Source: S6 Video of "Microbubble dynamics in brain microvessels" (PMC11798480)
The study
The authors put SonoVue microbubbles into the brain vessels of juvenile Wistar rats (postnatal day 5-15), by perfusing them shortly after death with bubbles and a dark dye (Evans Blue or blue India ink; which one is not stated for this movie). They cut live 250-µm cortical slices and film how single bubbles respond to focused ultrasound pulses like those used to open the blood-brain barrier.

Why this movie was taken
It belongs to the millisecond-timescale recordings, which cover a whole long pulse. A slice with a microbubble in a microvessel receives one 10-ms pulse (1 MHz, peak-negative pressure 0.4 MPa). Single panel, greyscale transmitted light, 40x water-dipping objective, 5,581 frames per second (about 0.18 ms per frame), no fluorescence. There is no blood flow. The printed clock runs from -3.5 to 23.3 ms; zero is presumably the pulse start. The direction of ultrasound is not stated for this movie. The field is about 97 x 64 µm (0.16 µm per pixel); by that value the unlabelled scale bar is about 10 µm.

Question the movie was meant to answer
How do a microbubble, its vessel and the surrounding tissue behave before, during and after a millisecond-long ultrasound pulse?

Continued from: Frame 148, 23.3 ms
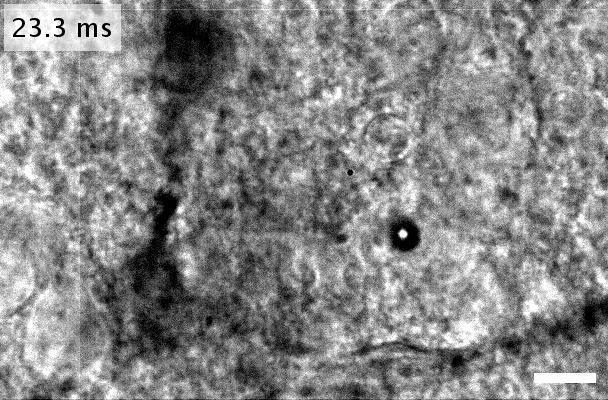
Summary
A brain capillary is a narrow endothelial tube on basement membrane, embedded in soft neuropil. Ultrasound makes the bubble's gas oscillate and pushes it, so wall and tissue must resist that load.

The bubble rested in its capillary until 0 ms. It then moved along the vessel in stops and starts, jumping about 7 µm by 0.7 ms and advancing again by 2.0–2.4 ms. It pushed sideways against the slice's drift at 3.1–3.6 ms, then crossed the vessel line by 4.2 ms, probably through the wall. From there it travelled unevenly through neuropil until 10.0 ms, at an apparent width that narrowed from about 14–15 to 12.5 µm. Tissue on both sides of its path was spread by 0.5–0.8 µm and largely sprang back behind it.

When the sound apparently stopped, the bubble shrank to about 5 µm, versus 6–7 µm at rest. Cell outlines, pushed about 6 µm at most, returned to within 1–2 µm by 23.3 ms. The bubble stayed about 38 µm from the vessel, so the slice mostly recovered but the bubble's displacement lasted.

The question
The movie answers partly. It clearly shows the bubble's behaviour: rest before the pulse (−3.5 ms), movement along the vessel and then away from it during the pulse (0–10.0 ms), and shrinkage with partial recoil afterwards (10.2–23.3 ms). It also shows the slice shifting and recovering (3.6, 7.3, 11.6 and 23.3 ms).

Exit from the vessel is strongly suggested by 4.2–5.3 ms, but no tear is resolved, and an unseen branch remains possible. Barrier leakage and cell injury cannot be judged. Individual oscillations are too fast for these frames. This is one bubble, without blood flow.

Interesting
1. The vessel confined the bubble for nearly 4 ms before it escaped, and just before that the bubble moved against the slice's drift. The wall may fail after repeated loading, or the bubble may have reached a weak site; a steady radiation force alone does not explain the reversal. In chick membrane vessels at higher pressures, most escapes came within 0.5 ms, and radiation force did not seem dominant [PMC10945333]. Moderately sure of the delay, unsure why. Test: vary pulse length, pressure and sound direction, then label laminin and collagen IV.

2. The neuropil showed no open tunnel behind the bubble, yet its fine texture along the route no longer matched the start, while tissue well to either side did. Processes may spring back elastically while hiding torn membranes. Fairly sure there was no large cavity, moderately sure of a lasting local change, unsure about damage. Test: propidium iodide, calcium imaging and electron microscopy along the route.

3. A dark stub stayed where the bubble had first rested, and moved with the tissue. It could be concentrated dye, collapsed wall or trapped gas. Sure it persists, unsure what it is. Test: fluorescent lumen dye plus endothelial label, imaged in depth.

